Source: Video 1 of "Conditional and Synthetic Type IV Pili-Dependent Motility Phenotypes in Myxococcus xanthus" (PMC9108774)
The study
M. xanthus, a rod-shaped soil bacterium, has two surface motility systems: social (S) motility, which uses type IV pili, and adventurous (A) motility, which does not. The authors study the gene sglS by comparing strains with and without it at different temperatures.

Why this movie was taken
It is the parent-strain reference for the mutant movies. The strain is DK1217 (aglB1), which lacks A-motility and has intact sglS. Cells lie on a CTT pad with 0.5% agar and 2 mM CaCl2. Single panel, inverted microscope, 60x oil objective, no fluorescent marker; cells appear as dark rods. Frames about 20 s apart for about 1 h, with a clock at lower left. The printed scale bar reads 50 µm (the caption says 5 µm). The caption gives 33°C; the text suggests this may mean cells grown at 33°C and then moved to 24°C for filming, which is unsure.

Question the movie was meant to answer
What do individual cells and groups of this strain do on soft agar over about an hour?

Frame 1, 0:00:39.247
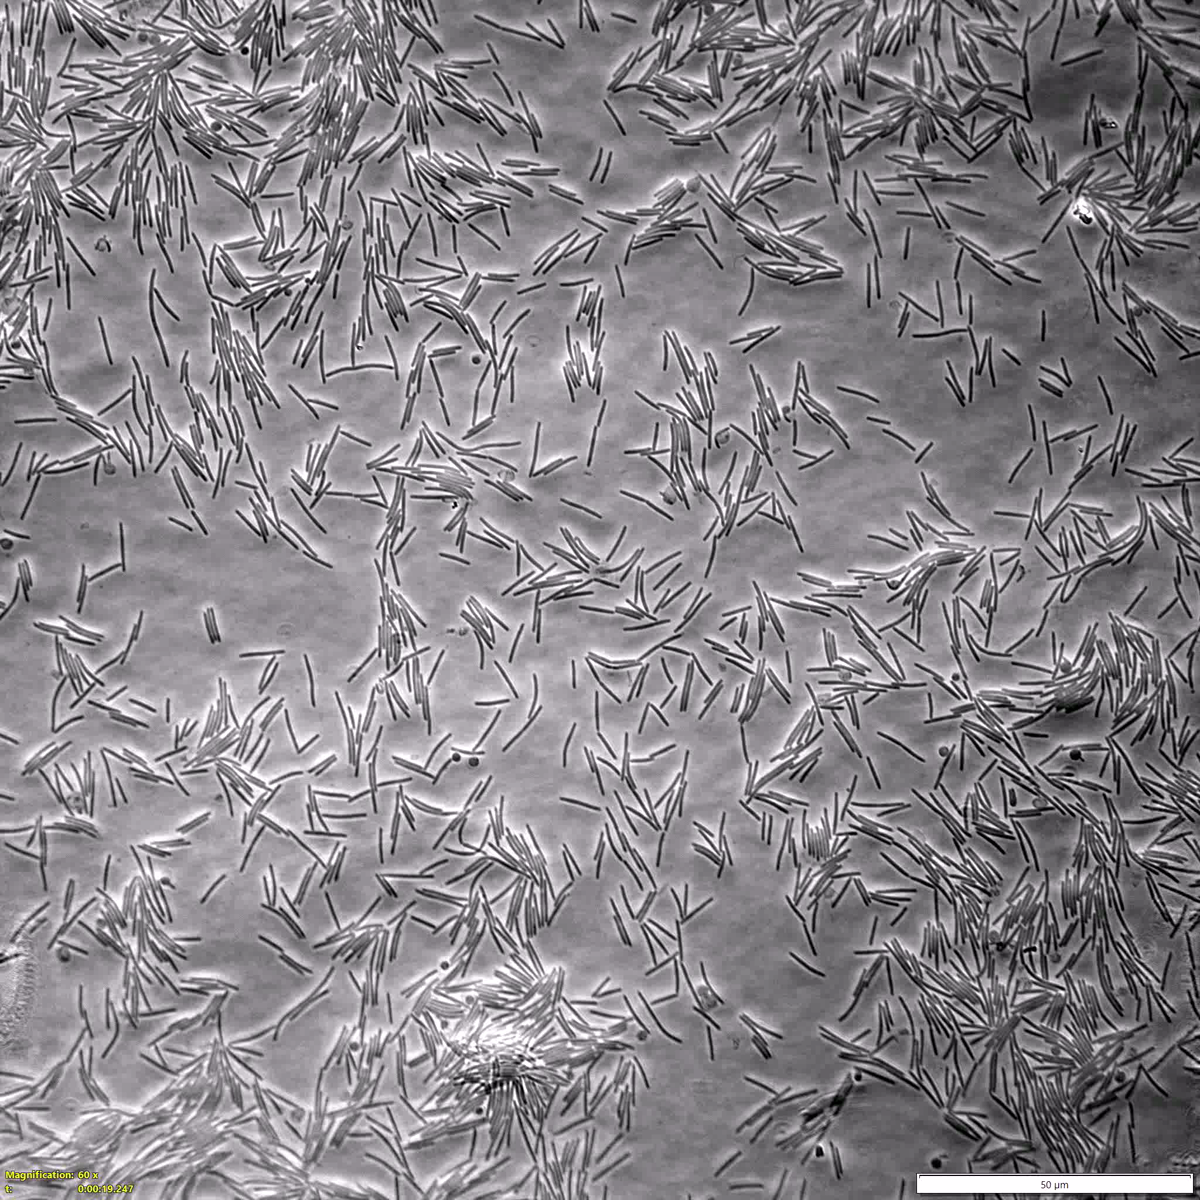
These are Myxococcus xanthus rods, a predatory soil bacterium without flagella. With A-motility disabled by aglB1, each cell's remaining known engine is its type IV pili. In other work, the pili extend from the leading pole, stick to neighbours or to exopolysaccharide on cells and substrate, and retract under the PilT motor, hauling the cell forward. Cells periodically reverse by moving pilus activity to the opposite pole. Because exopolysaccharide both anchors pili and glues cells together, this movement is usually strongest within groups, and soft, wet agar favours it. The movie asks how far these sglS-intact cells travel, alone and together, as a baseline for the mutants.

At the start the population is patchy, with crowded regions separated by open agar. Most rods lie in a single layer, joined side by side in small rafts or touching near their poles in V shapes and branching chains; only a few are isolated. Such contacts suit pilus-driven pulling, but deposition and cell division could also produce them. One dense clump near the lower edge is probably several cells thick. Separately resolved rods measure about 6 µm (mostly 5 to 7 µm) against the printed 50 µm bar, a normal length, so the caption's 5 µm is likely wrong. A few round bodies among them may be damaged, rounded-up cells. One still frame cannot show which cells are moving.

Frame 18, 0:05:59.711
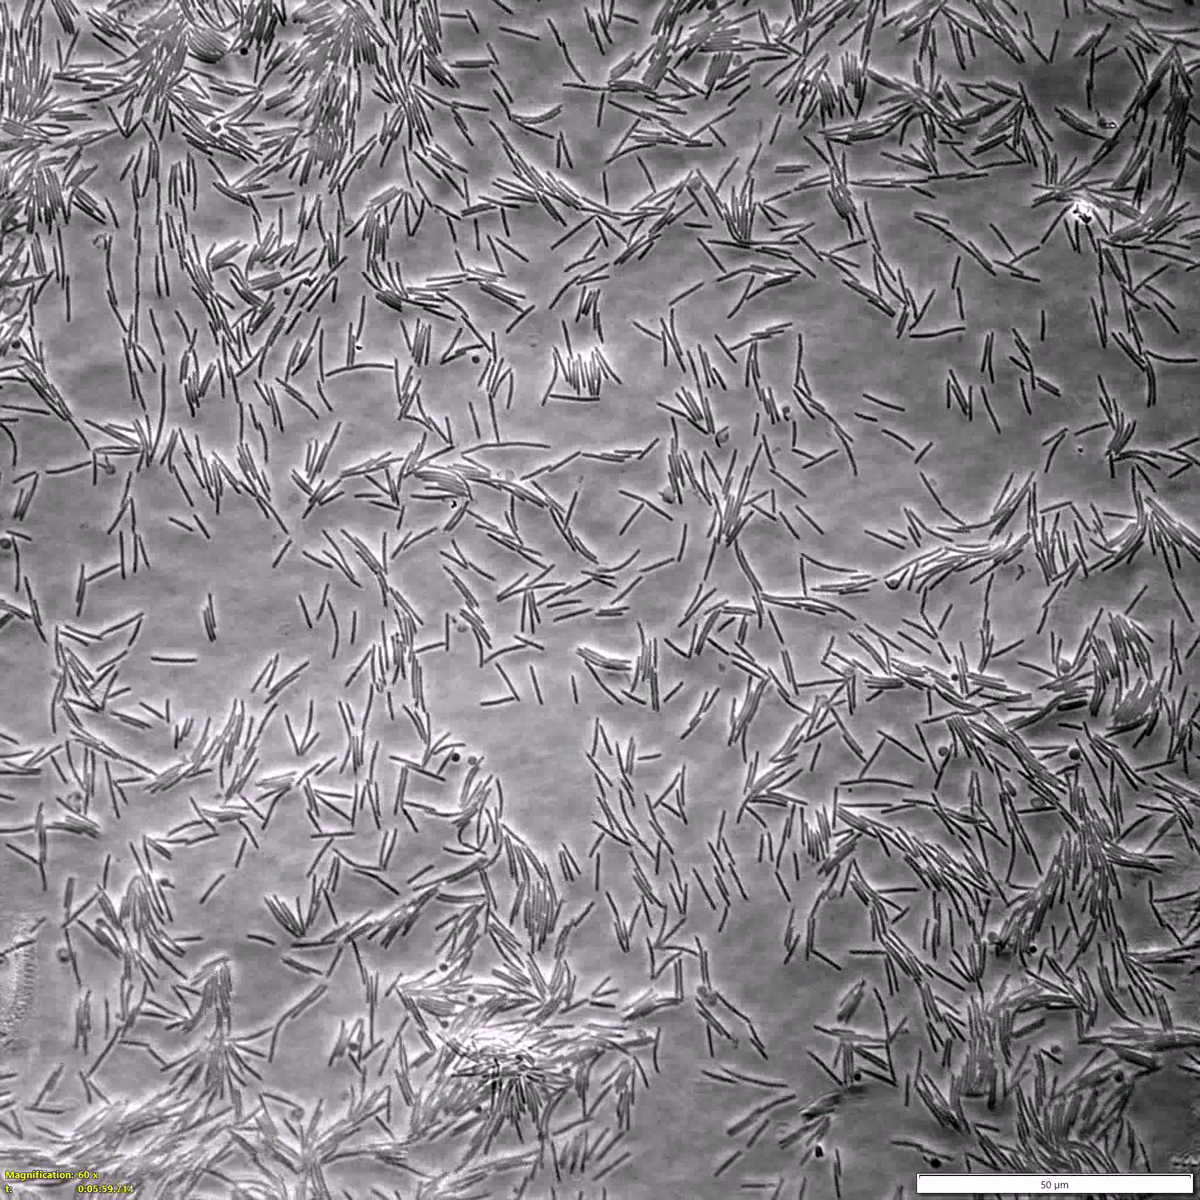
The parent cells are moving, but only part of the population at any moment. Over about five minutes many rods have shifted by a cell length or more and changed neighbours. Over any one minute, however, roughly two thirds of the separately visible rods stay where they are. Near the crowded upper left, side-by-side bundles have loosened into roughly parallel, pole-to-pole files tens of micrometres long. Other bent streams now link groups across the middle and upper right.

Several sparsely placed rods and an isolated pair, as well as the round bodies, have barely moved, which argues against drift or fluid flow carrying the field. Rods with open agar around them stay put about as often as rods lying close to others, so company alone does not decide who moves. Because A-motility is disabled, type IV pili are the likely motor. Each cell probably pulls on the cell ahead or on exopolysaccharide left along its path, which would favour files, though pili themselves are not visible here.

Contact alone does not guarantee travel: one small central raft has stayed put while gaining a rod across its cell ends, and the dense lower clump persists, perhaps held by cell-cell adhesion.

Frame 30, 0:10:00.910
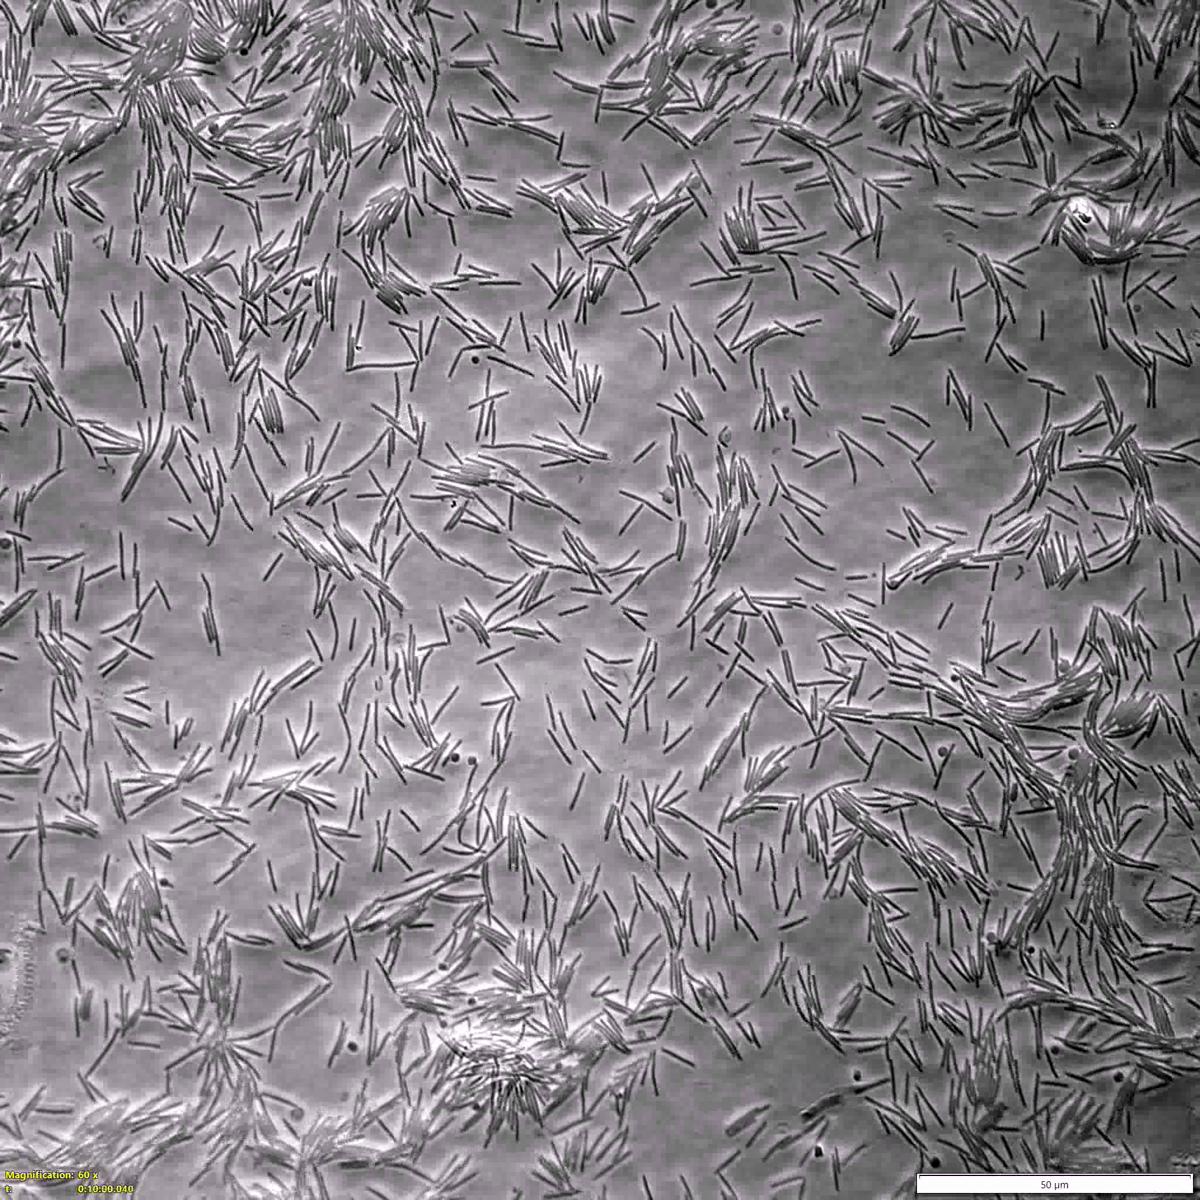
The groups are exchanging members rather than simply growing. In four minutes the long pole-to-pole files at upper left have broken into short rafts separated by gaps. Just below them, scattered rods have gathered into a slanting bundle of side-by-side cells. The file is therefore a temporary arrangement: probably each cell pulls on whichever neighbours or exopolysaccharide its pili catch, and a file breaks when some cells turn, lag or reverse. Reversals are known in this species but cannot be assigned to single rods here.

The small central raft that had seemed fixed has now rearranged into a slanted group without its crossing rod, so its earlier stillness was only a pause. At upper right, rods have collected in a curved band around the bright body, perhaps held by one another or by material on it. Streams at lower right have become more continuous.

The core of the dense lower clump and several sparse rods still barely move. Over one minute about six rods in ten stay put whether or not they have a close neighbour, so contact neither guarantees movement nor is plainly needed for it.

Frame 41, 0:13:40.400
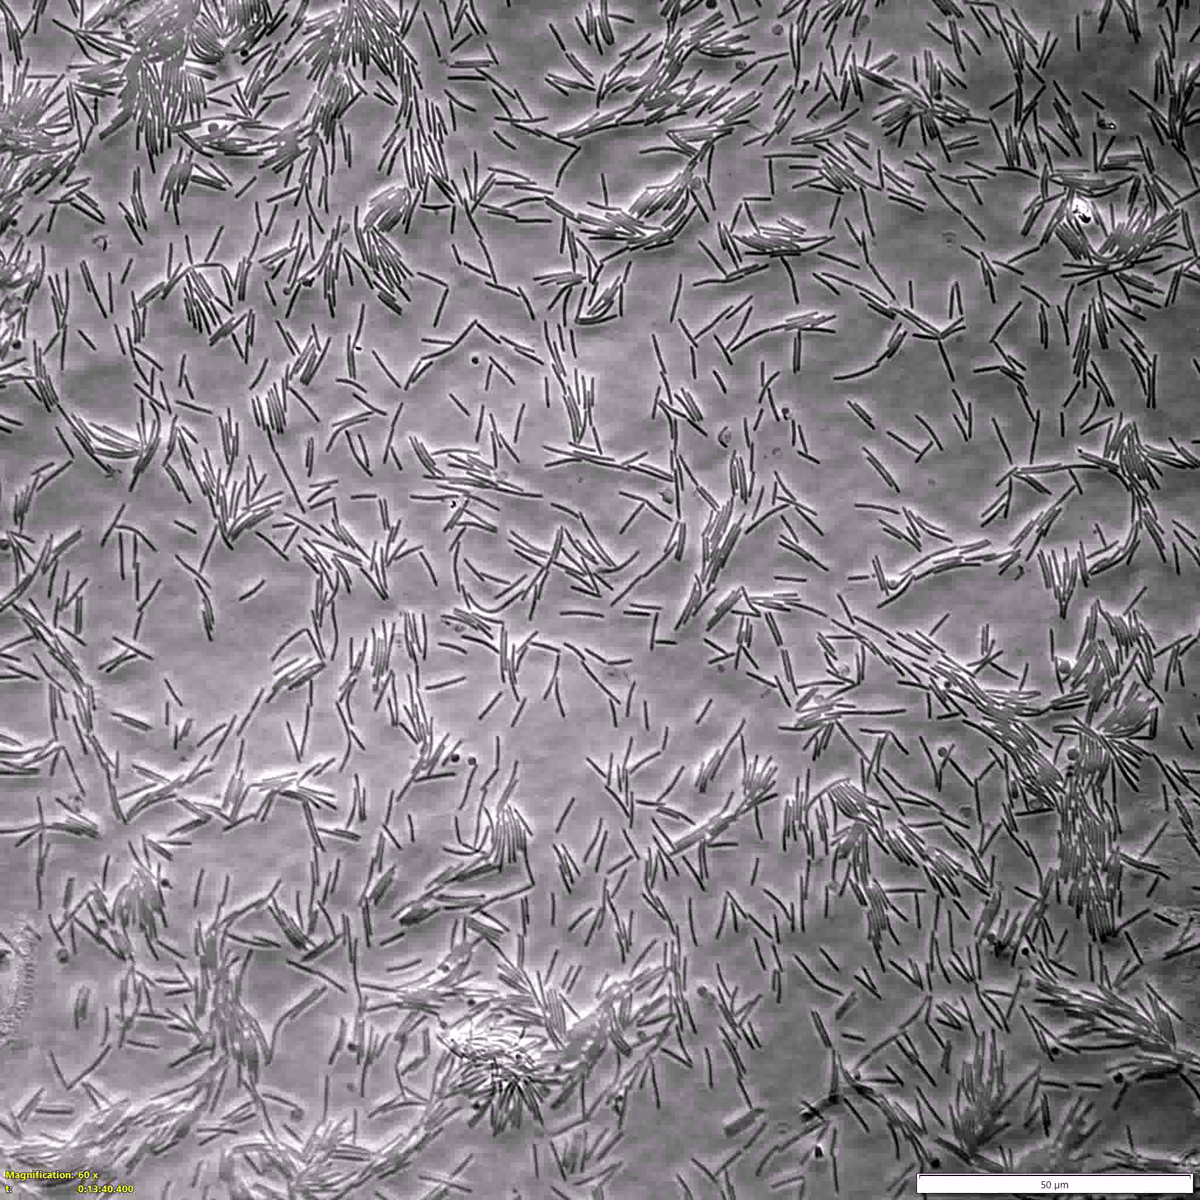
The cells keep forming and dissolving groups without gathering into one large aggregate. The slanting bundle below the upper-left crowd has loosened into short, differently angled rafts, while beside it rods have converged into a fan with their poles close together. Near the stationary round body, an L-shaped pair has separated and other rods have joined end to end into an arch. Such turnover within four minutes is far too fast for growth, as *M. xanthus* divides over hours. It suggests that pilus attachments and cell-cell adhesion are strong enough to pull and align cells but release readily.

Crowded streams last longer than small rafts. At right, the winding stream has straightened into a broader band of aligned rods feeding a dense column. Side contact probably aligns the cells, and shared exopolysaccharide may offer more pilus anchors, though neither is visible. The central upright bundle and the lower clump keep their places, so persistence of a group need not mean its members are travelling.

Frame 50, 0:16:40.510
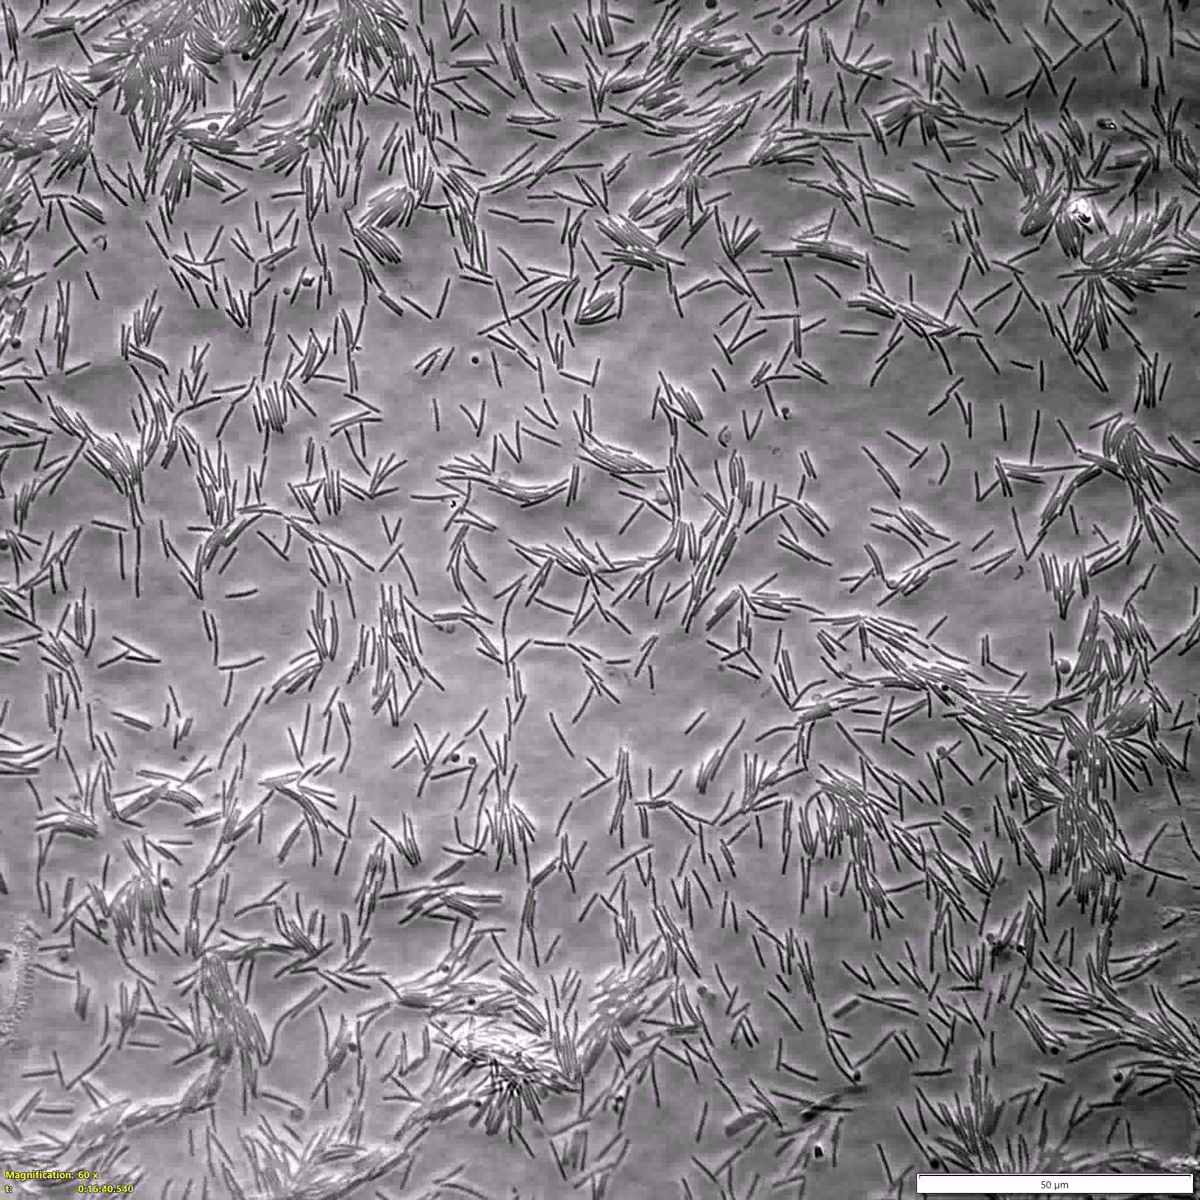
The cells are re-sorting somewhat faster than before, and their links hold only briefly before giving way. Fewer than half of the separately visible rods now keep their place for a full minute, against about two thirds at the start. The end-to-end arch beside the stationary round body kept its shape for little more than a minute, then came apart in about another, leaving short, scattered rods. Meanwhile the fan below the upper-left crowd thinned as rods lined up into a new curved file, about 30 µm long, running from its apex. Nearby, an upright bundle swung over and merged with the rods lying across its lower end. This reorientation suggests rods being pulled or steered by neighbours, probably through pili catching cells or shared exopolysaccharide, with side adhesion then aligning them.

My earlier contrast between lasting streams and brief rafts was too simple: a slender stream at mid-right has broken, while some small rafts have held. The dense right-hand band and lower clump persist. Several sparse rods remain fixed, but rods on open agar are no more likely to stay put than those beside others, so the stillness belongs to individual cells rather than to isolation.

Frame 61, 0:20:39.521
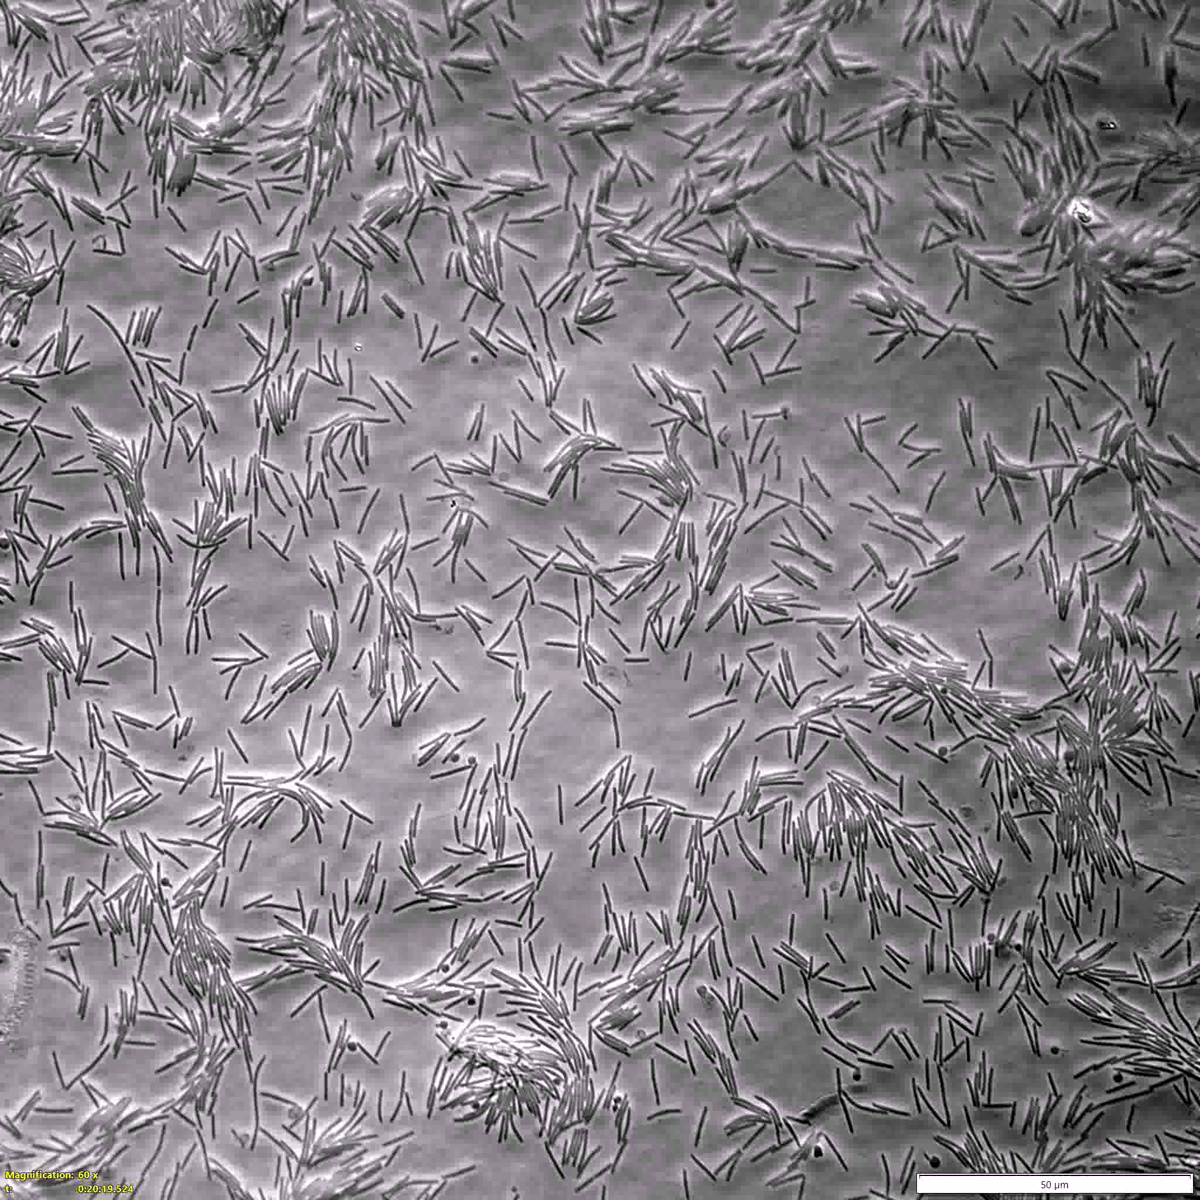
The cells are still swapping partners, but some larger groups are now gaining rods faster than they lose them. At lower left, rods have gathered into a thicker, nearly parallel column. Around the dense lower clump, aligned rods now curve along one flank while the bundle leading away from it has thinned. I had treated this clump as almost static; its core stays put, but its edge recruits and reorients cells. Pili probably draw rods toward neighbours or shared exopolysaccharide, and side contact then bends their paths along the clump. Simple crowding of passing cells could look similar.

Small links remain short-lived. Near the stationary round body, rods joined pole to pole in a zigzag, then separated within about a minute. The upright bundle below the upper-left crowd lost its trailing arch and extended into a stepped downward file. A compact raft in the upper middle hardly changed, again showing that cell contact does not ensure movement.

